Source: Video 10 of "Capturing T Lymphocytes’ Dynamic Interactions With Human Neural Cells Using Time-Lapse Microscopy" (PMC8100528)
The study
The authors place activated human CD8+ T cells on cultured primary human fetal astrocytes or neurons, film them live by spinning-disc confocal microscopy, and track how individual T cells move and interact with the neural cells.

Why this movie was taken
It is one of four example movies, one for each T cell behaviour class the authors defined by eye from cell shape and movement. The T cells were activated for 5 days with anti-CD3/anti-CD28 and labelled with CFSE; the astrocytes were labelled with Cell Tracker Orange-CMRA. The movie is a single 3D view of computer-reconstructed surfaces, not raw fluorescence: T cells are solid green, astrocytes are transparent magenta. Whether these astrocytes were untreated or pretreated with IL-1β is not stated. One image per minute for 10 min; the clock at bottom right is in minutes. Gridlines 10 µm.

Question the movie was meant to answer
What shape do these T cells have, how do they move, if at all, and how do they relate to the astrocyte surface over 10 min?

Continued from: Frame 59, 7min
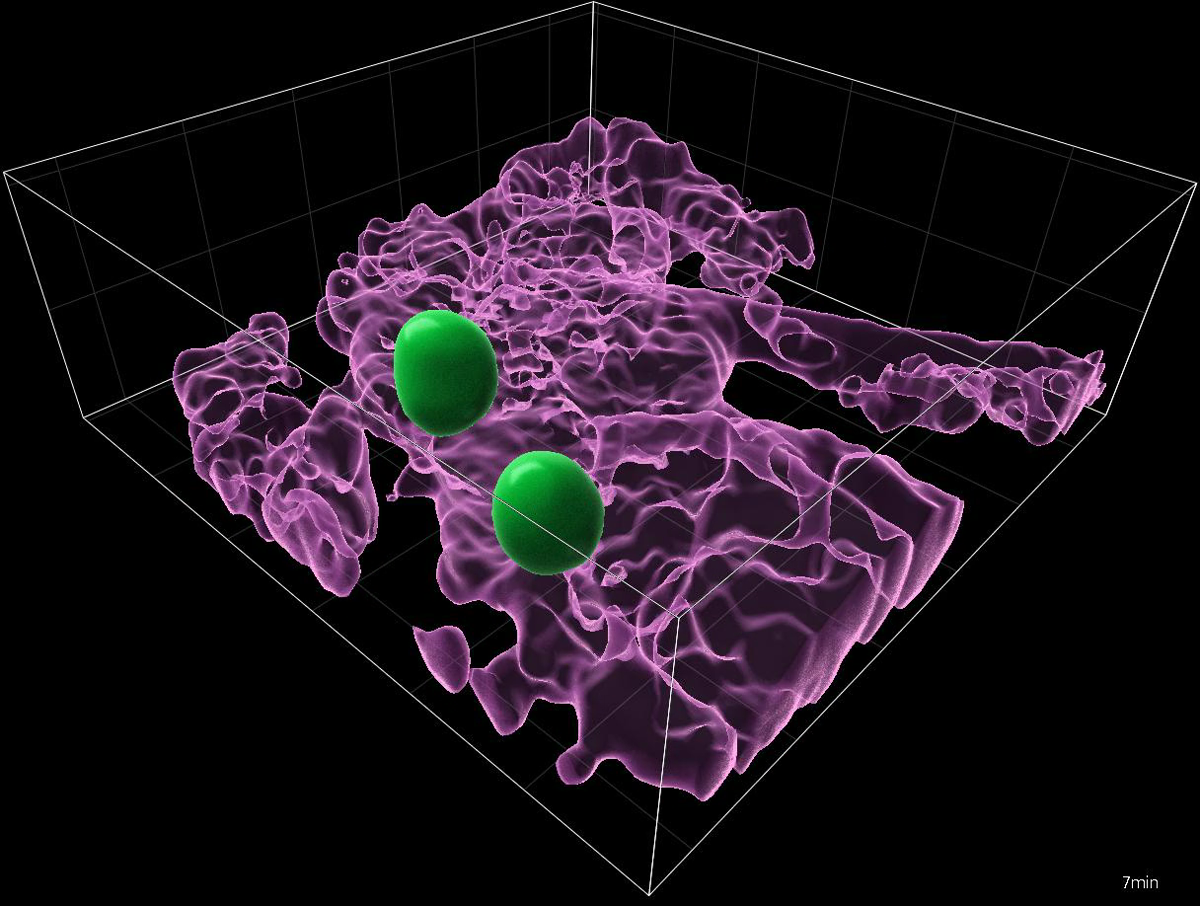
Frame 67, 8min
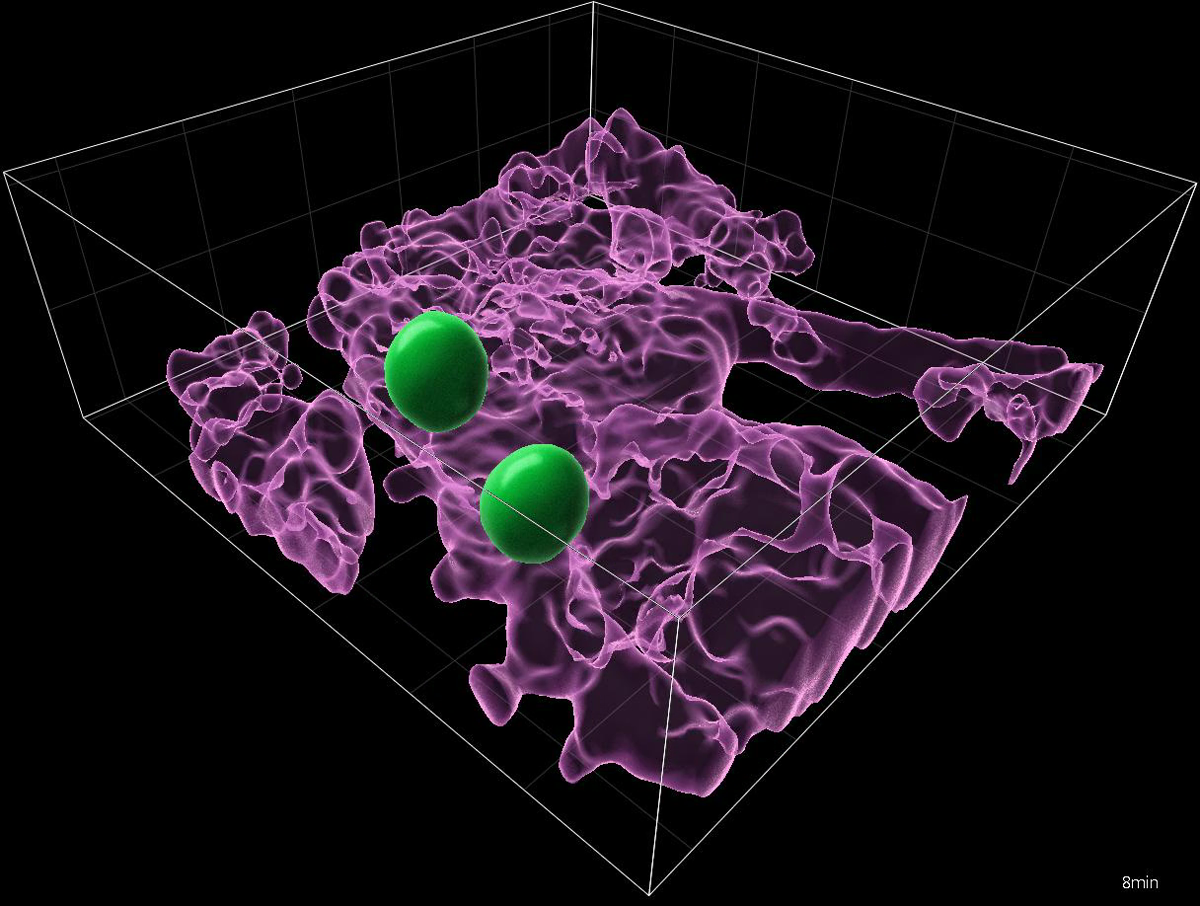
Both T cells stay round and unpolarized, but the lower one makes its largest shift since the first minute, about 1.0–1.3 µm, again toward the upper cell. The upper cell moves about 0.5 µm in a similar direction, while the astrocyte edges shift only about 0.2 µm. Shared drift therefore explains little of the lower cell's step, and this cell is no longer holding its spot: it now lies roughly 2 µm from where it was at 5 min and nearly 4 µm from its start.

The lower cell takes that step without a leading edge or uropod; its slightly long axis tilts but does not lengthen. A slip or wobble on its attachment is more likely than ordinary crawling, although weak motility without visible polarity is possible. The upper cell stays a smooth ovoid, so the 6-min ridge has not returned. Neither cell flattens against the astrocytes.

The separate small astrocyte lobe disappears, and much of the band beside the long process is lost. Both probably dropped below the detection threshold again; neither T cell is beside the lost material, so nothing points to T cell damage. The lobe on the margin below the upper T cell persists and looks rounder.

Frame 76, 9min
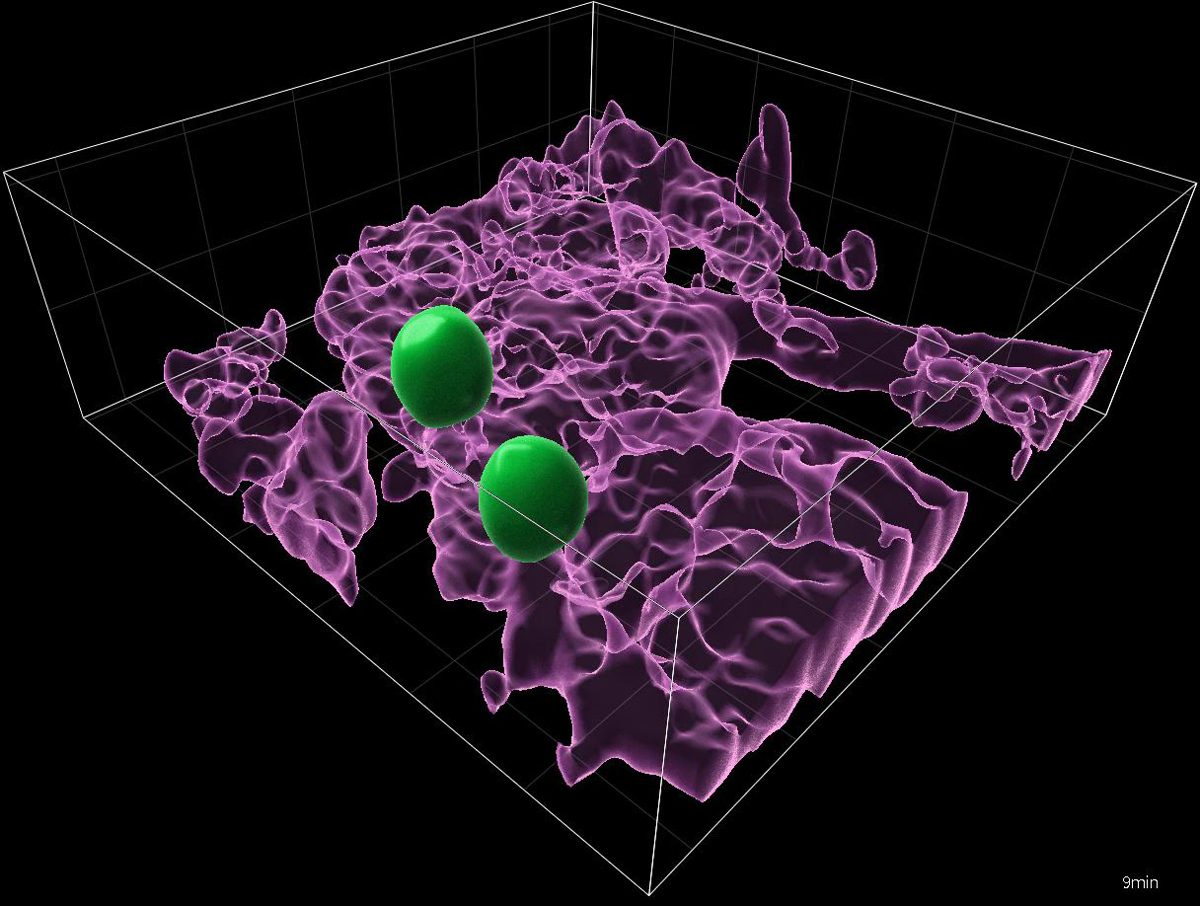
Both T cells remain round, and the lower one slows without going back: it shifts only about 0.5 µm, but in the same general direction as before, so it is now about 2.5 µm from its 5-min position. That is a slow creep in one direction rather than wobble about a fixed spot. The upper cell moves about 0.5 µm and stays a smooth ovoid. The astrocyte edges show no consistent matching shift, so some of this is probably the cells' own movement, though surface fitting could contribute.

The lower cell becomes slightly taller and a little less regular in outline, as in earlier reversible changes, with no leading edge, uropod or flattened base. Nine minutes without sustained polarization argue against searching. They do not rule out a lasting contact: this group describes round T cells as synapse-like because they keep long-lasting contacts with neural cells without extending pseudopods (PMC10513376).

A tall astrocyte lobe at the back reappears within this minute, with a short beaded piece beside it, while a small knob below the lower T cell shrinks onto a thin neck. Such abrupt, scattered changes again suit dim material near the detection threshold better than growth or injury.

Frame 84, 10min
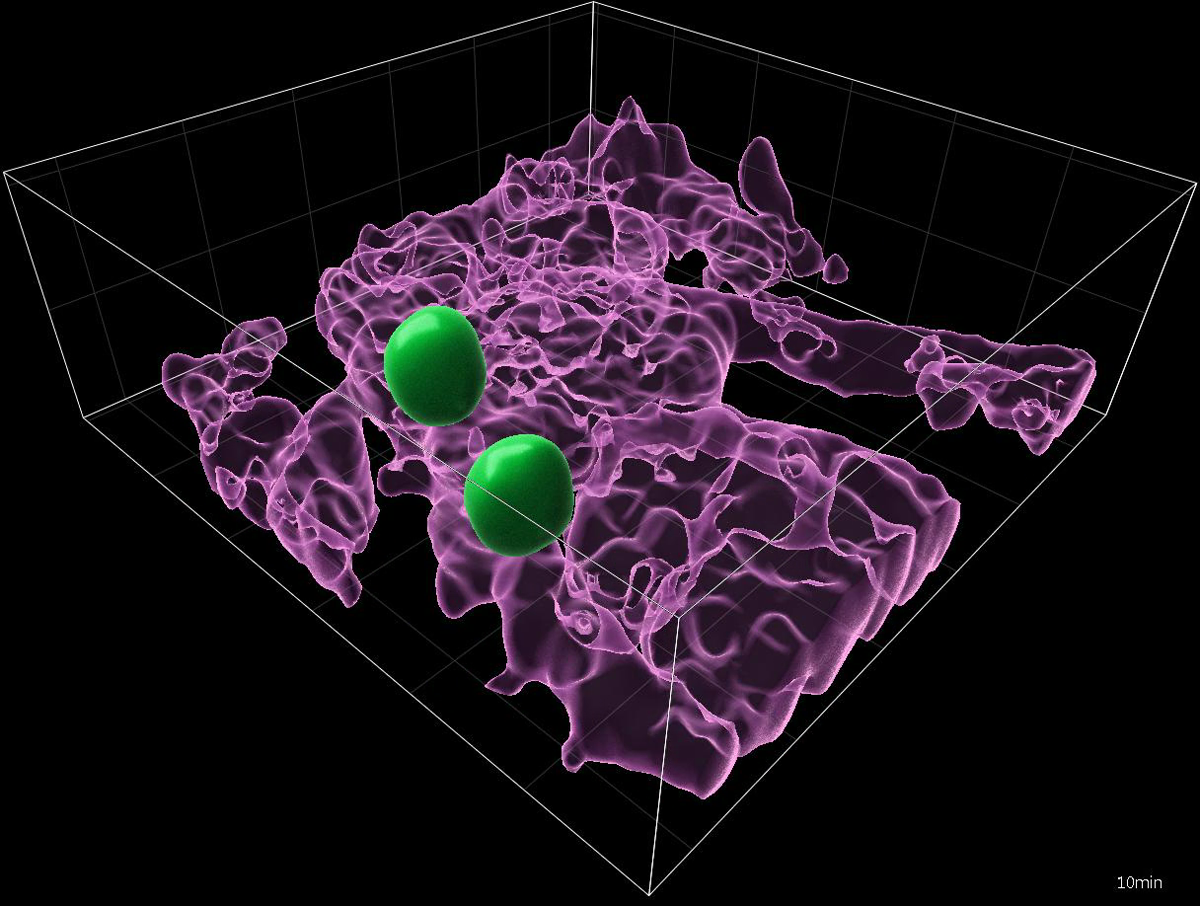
Both T cells finish as they began, round and unpolarized, but only the upper one is close to its starting spot, about 1 µm away. The lower one moves another 0.8 µm or so and ends about 5 µm from its start, some two-thirds of its own diameter, nearer to the upper cell. The astrocyte bodies barely shift in this minute, so drift does not explain it. That cell becomes slightly squatter and blunter without a leading edge or uropod, so a passive slip or weak, unpolarized motility remains likelier than ordinary crawling.

Across 10 minutes, neither cell clearly exceeds about 2 µm per minute, and no shape change lasts. This fits a round, largely non-migrating behaviour. Whether the cells are held by a small hidden contact, loosely attached, quiescent or damaged remains open, as the surfaces report neither adhesion, calcium nor viability.

The back lobe and its beaded neighbour shrink, while the narrow-necked knob becomes a pointed tip, again probably threshold effects. The lobe on the margin below the upper T cell is still there. Nothing visible indicates astrocyte injury.

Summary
Two activated human CD8+ T cells, each about 7–9 µm across, remain round and unpolarized over fetal astrocytes for 10 min. In other settings, crawling T cells form a leading edge and uropod, and activated human T cells migrating on ICAM-1 average about 5 µm per minute (PMC3428288). Neither cell sustains such a shape or speed. The upper cell makes a brief blunt ridge at 6 min that is gone by 7 min, and ends about 1 µm from its start; its small shifts partly follow those of the astrocytes.

The lower cell moves in three phases: a step of about 2 µm in the first minute, four minutes within about 1 µm of one spot, then a slow creep of about 3 µm from 5 to 10 min, mostly in one direction. It ends about 5 µm from its start. The main astrocyte bodies do not shift with it, so field drift cannot explain this. Slow passive slipping, local substrate movement or weak motility could. Dim astrocyte fragments appear and vanish, probably around the detection threshold, with no visible injury.

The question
The movie answers shape clearly and movement mostly. Both T cells are compact spheres or ovoids throughout. Reconstruction does not hide large protrusions, because the companion scanning, dancing and poking movies, made the same way, show elongated or lobed T cells. The upper cell stays in place. The lower one creeps about 5 µm in this view, assuming constant height. Both average under 1 µm per minute, below the 2 µm per minute that this group counts as arrested (PMC9434874), with only the lower cell's first step near that limit.

The relation to astrocytes is partly answered. In the companion poking movie, the transparent astrocyte surface veils the T cell's sunken base. Here nothing veils either T cell, so neither visibly pushes into an astrocyte. A small contact hidden underneath remains possible. Lack of visible spreading does not exclude a stable contact: the group classes round cells, with poking cells, as synapse-like in motion because they keep long-lasting contacts without extending pseudopods (PMC10513376, PMC9434874). This movie cannot show whether that holds for these two cells.

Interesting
First, the lower cell moves mostly one way while staying round, and its gap to the upper cell falls by roughly a fifth, from about 19 to 15 µm between centres if both sit at the same height. This could be slipping, weak motility or attraction; I am confident of the displacement but not its cause. Tracking 3D positions with fixed reference beads, with and without an actin inhibitor, would help separate these.

Second, the upper cell's 6-min ridge could be a brief cortical contraction. Confidence is low, because it occupies one time point. Raw images every few seconds with an F-actin reporter, with and without a myosin inhibitor, would test it.

Third, a lobe on the astrocyte margin just below the upper T cell appears at 2 min, is gone from 3 to 6 min, then returns at 7 min and stays to the end. Four consecutive time points make a one-frame flicker unlikely, so local ruffling is possible. It returns as the lower T cell creeps closer, but its earlier appearance at 2 min weakens a simple response to that approach. Confidence is low; an astrocyte membrane reporter and T cell-free controls would help.

